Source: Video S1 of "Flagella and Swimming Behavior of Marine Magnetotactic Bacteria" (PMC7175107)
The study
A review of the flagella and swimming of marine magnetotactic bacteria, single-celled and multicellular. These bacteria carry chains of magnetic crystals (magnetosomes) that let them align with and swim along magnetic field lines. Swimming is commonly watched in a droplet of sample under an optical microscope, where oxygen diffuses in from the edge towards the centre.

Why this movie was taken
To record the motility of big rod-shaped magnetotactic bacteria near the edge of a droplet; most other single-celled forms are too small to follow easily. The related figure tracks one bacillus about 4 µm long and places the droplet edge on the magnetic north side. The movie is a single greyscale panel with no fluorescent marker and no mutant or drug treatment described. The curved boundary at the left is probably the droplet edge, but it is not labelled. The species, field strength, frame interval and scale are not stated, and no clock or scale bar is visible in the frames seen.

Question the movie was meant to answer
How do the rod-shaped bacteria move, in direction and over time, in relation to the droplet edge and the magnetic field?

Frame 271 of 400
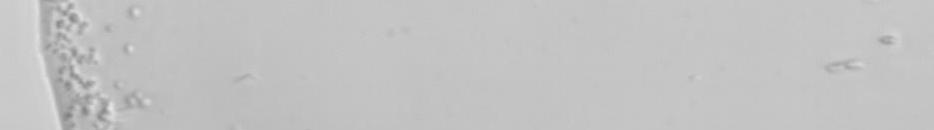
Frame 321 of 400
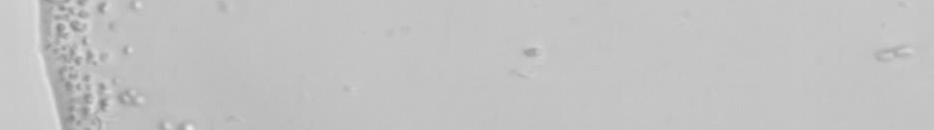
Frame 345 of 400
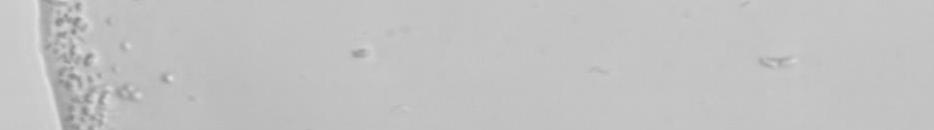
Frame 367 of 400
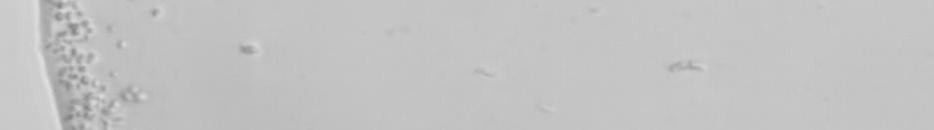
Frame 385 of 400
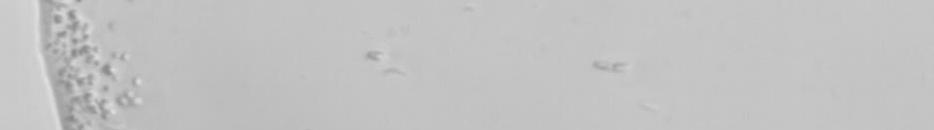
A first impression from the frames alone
A compact cell swims faster away from the edge than toward it. Frames: on one continuously visible cell, the steady inbound run covers about 0.2 big-rod lengths per frame and the steady outbound run after reversal about 0.28, roughly 1.4 to 1.5 times faster. The slender cell shows little difference between directions, and the big rod's return is faster on average than its outward leg, so the sign and size of the asymmetry differ between cells. The notes treat the reversal as a simple switch of thrust direction. Inference: pushing and pulling flagellar arrangements may not be equally powerful, or the motors may run faster in one sense, or high oxygen near the edge may raise the proton motive force just before the retreat. Depth or distance from glass could also differ between legs.

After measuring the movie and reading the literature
One small cell retreats faster than it arrives
In one reversal by one small bacterium near the edge of a water drop, the retreat was about one and a half times faster than the approach; of six other cells that could be followed both ways, one more was faster going out, three were about equal and two were faster coming back.

Magnetotactic bacteria gathered at the oxygen-rich edge of a drop often make excursions away from it and return. The question was whether one compact cell in this movie retreats faster than it arrives.

It does, in the one reversal it makes. What would show why cannot be tested here: flagella are not visible, height is unknown, and the cell does not repeat the turn. The cell enters at frame 263, runs towards the edge at 6.9-8.0 pixels per frame, hovers and creeps well short of the crowd, and between frames 375 and 377 steps to about 10.6-11 pixels per frame. Tracking and a separate line-fit both give a ratio of 1.48. The edge and specks are still and no frames are cut.

It is not a rule in this field. Of seven cells with both legs measurable, two are faster outward (this cell and a slow one beside the edge), three are about equal (slender, H, I) and two are faster on the return (J and the big rod). Only two small cells approach the edge, turn in clear view and retreat; one is asymmetric and the other, the slender cell, is not. Cell I speeds up by about a third within a single inbound leg, so a speed change does not need a reversal.

Two causes were weighed. Depth: the cell defocuses while leaving, but just after the step its contrast equals that of the last inbound window and the ratio is already 1.37. Contrast also rises during the turn, and it is only a proxy, so depth is disfavoured but not excluded. Oxygen: the cell quickens slightly towards the edge, but at equal distance it is 1.33-1.61 times faster going out; a lasting effect of exposure is untested. A faster propulsion state on the retreat is the best reading, about 60%, by inference. Body orientation and wobble gave no support.

The kind of pattern is known. The source review says backward swimming of multicellular magnetoglobules in bounce motion is faster than forward swimming. The nearest study opened gives 26.6 µm/s for jumps and 7.6 for returns in multicellular forms, with a pause between. A single-celled coccus is known to move back and forth near the drop edge. All three figures of the source were opened; only Figure 3A concerns this experiment, and it tracks the big rod. What is left as new is one measured example in a small, apparently single-celled form.

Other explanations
1) Depth or wall drag: about 15%. For: the outbound image slowly defocuses (peak contrast 36.5 to 31.5), and contrast rises during the turn (about 42 at frame 372), so height may have shifted at the turn. Against: contrast is 36.5 just after the step and 36.6 in the last inbound window, yet speeds are 10.94 and 7.99 (ratio 1.37). Contrast is only a proxy for height, so this is not excluded.

2) Oxygen or energy state raising motor speed: about 18%. For: inbound speed rises about 16% towards the edge in the compact cell (6.88 to 7.99), and 34% in cell I (6.25 to 8.39). Against: outbound speed at the same positions is still 1.33-1.61 times higher, so local oxygen alone does not explain it; a lasting effect of exposure is possible and untested. The slender cell went nearer to the edge and shows no such effect.

3) Flow or drift: about 2%. Edge and specks fixed; slender cell near symmetric in three legs.

4) Tracking error, splice or swap: about 1%. Tracker and line-fit agree.

5) Steeper out-of-plane inbound path: about 4%. Inbound contrast is steady, which argues against it, but height is not measured.

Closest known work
Nearest: PMC11480751 (opened by passage), escape motility of multicellular magnetotactic prokaryotes: jump, turnaround without movement, return, at distinct constant speeds; averages 26.6 µm/s jump and 7.6 µm/s return. Same sign and similar phases; differs in being colonies, with a larger ratio (3.5 against 1.48). It also says escape motility occurs, less commonly, in other morphotypes.

PMC7175107 (opened, source): backward faster than forward in bounce motion, stated for magnetoglobules.

PMC5088516 (opened by passage): single-celled coccus IT-1 swims fast back and forth near the drop edge under a bar magnet; no speeds per leg in the passages read.

PMC5711944 (opened by passage): Pseudomonas putida, some reversals change speed; wrapped 15.5, push 25.4, pull 29.0 µm/s. A possible mechanism, non-magnetic species.

PMC7010408 (opened by passage): push-and-pull bundles in coccus MC-1; no forward/backward comparison seen.

PMC7522084 (opened by passage): E. coli ATCC10798 backward 9.1, forward 8.7 µm/s.

PMC12791574, PMC13154873, PMC13141824, PMC3934378 (opened by passage): no paired-leg asymmetry found in the passages read.

Left as new: one measured example in a small, apparently single-celled form.

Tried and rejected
A general rule that retreat is faster: rejected, 2 of 7 cells. My earlier count of 1 of 3 small cells was too narrow and is replaced; a line-fit now measures cells I, J and an edge cell. Drift, flow, splice and tracking error: rejected. Depth as the main cause: disfavoured by matched contrast after the step, not excluded. Local oxygen alone: disfavoured by matched position. Body flip: undecided. Wobble frequency: no consistent peak, possible aliasing. Pairing with the similar-looking compact cell of frames 28-80 (12.8-13.9 px/frame outward): no inbound leg and identity cannot be shown. Literature searches gave no paired measurement for a single-celled magnetotactic form in what was read.

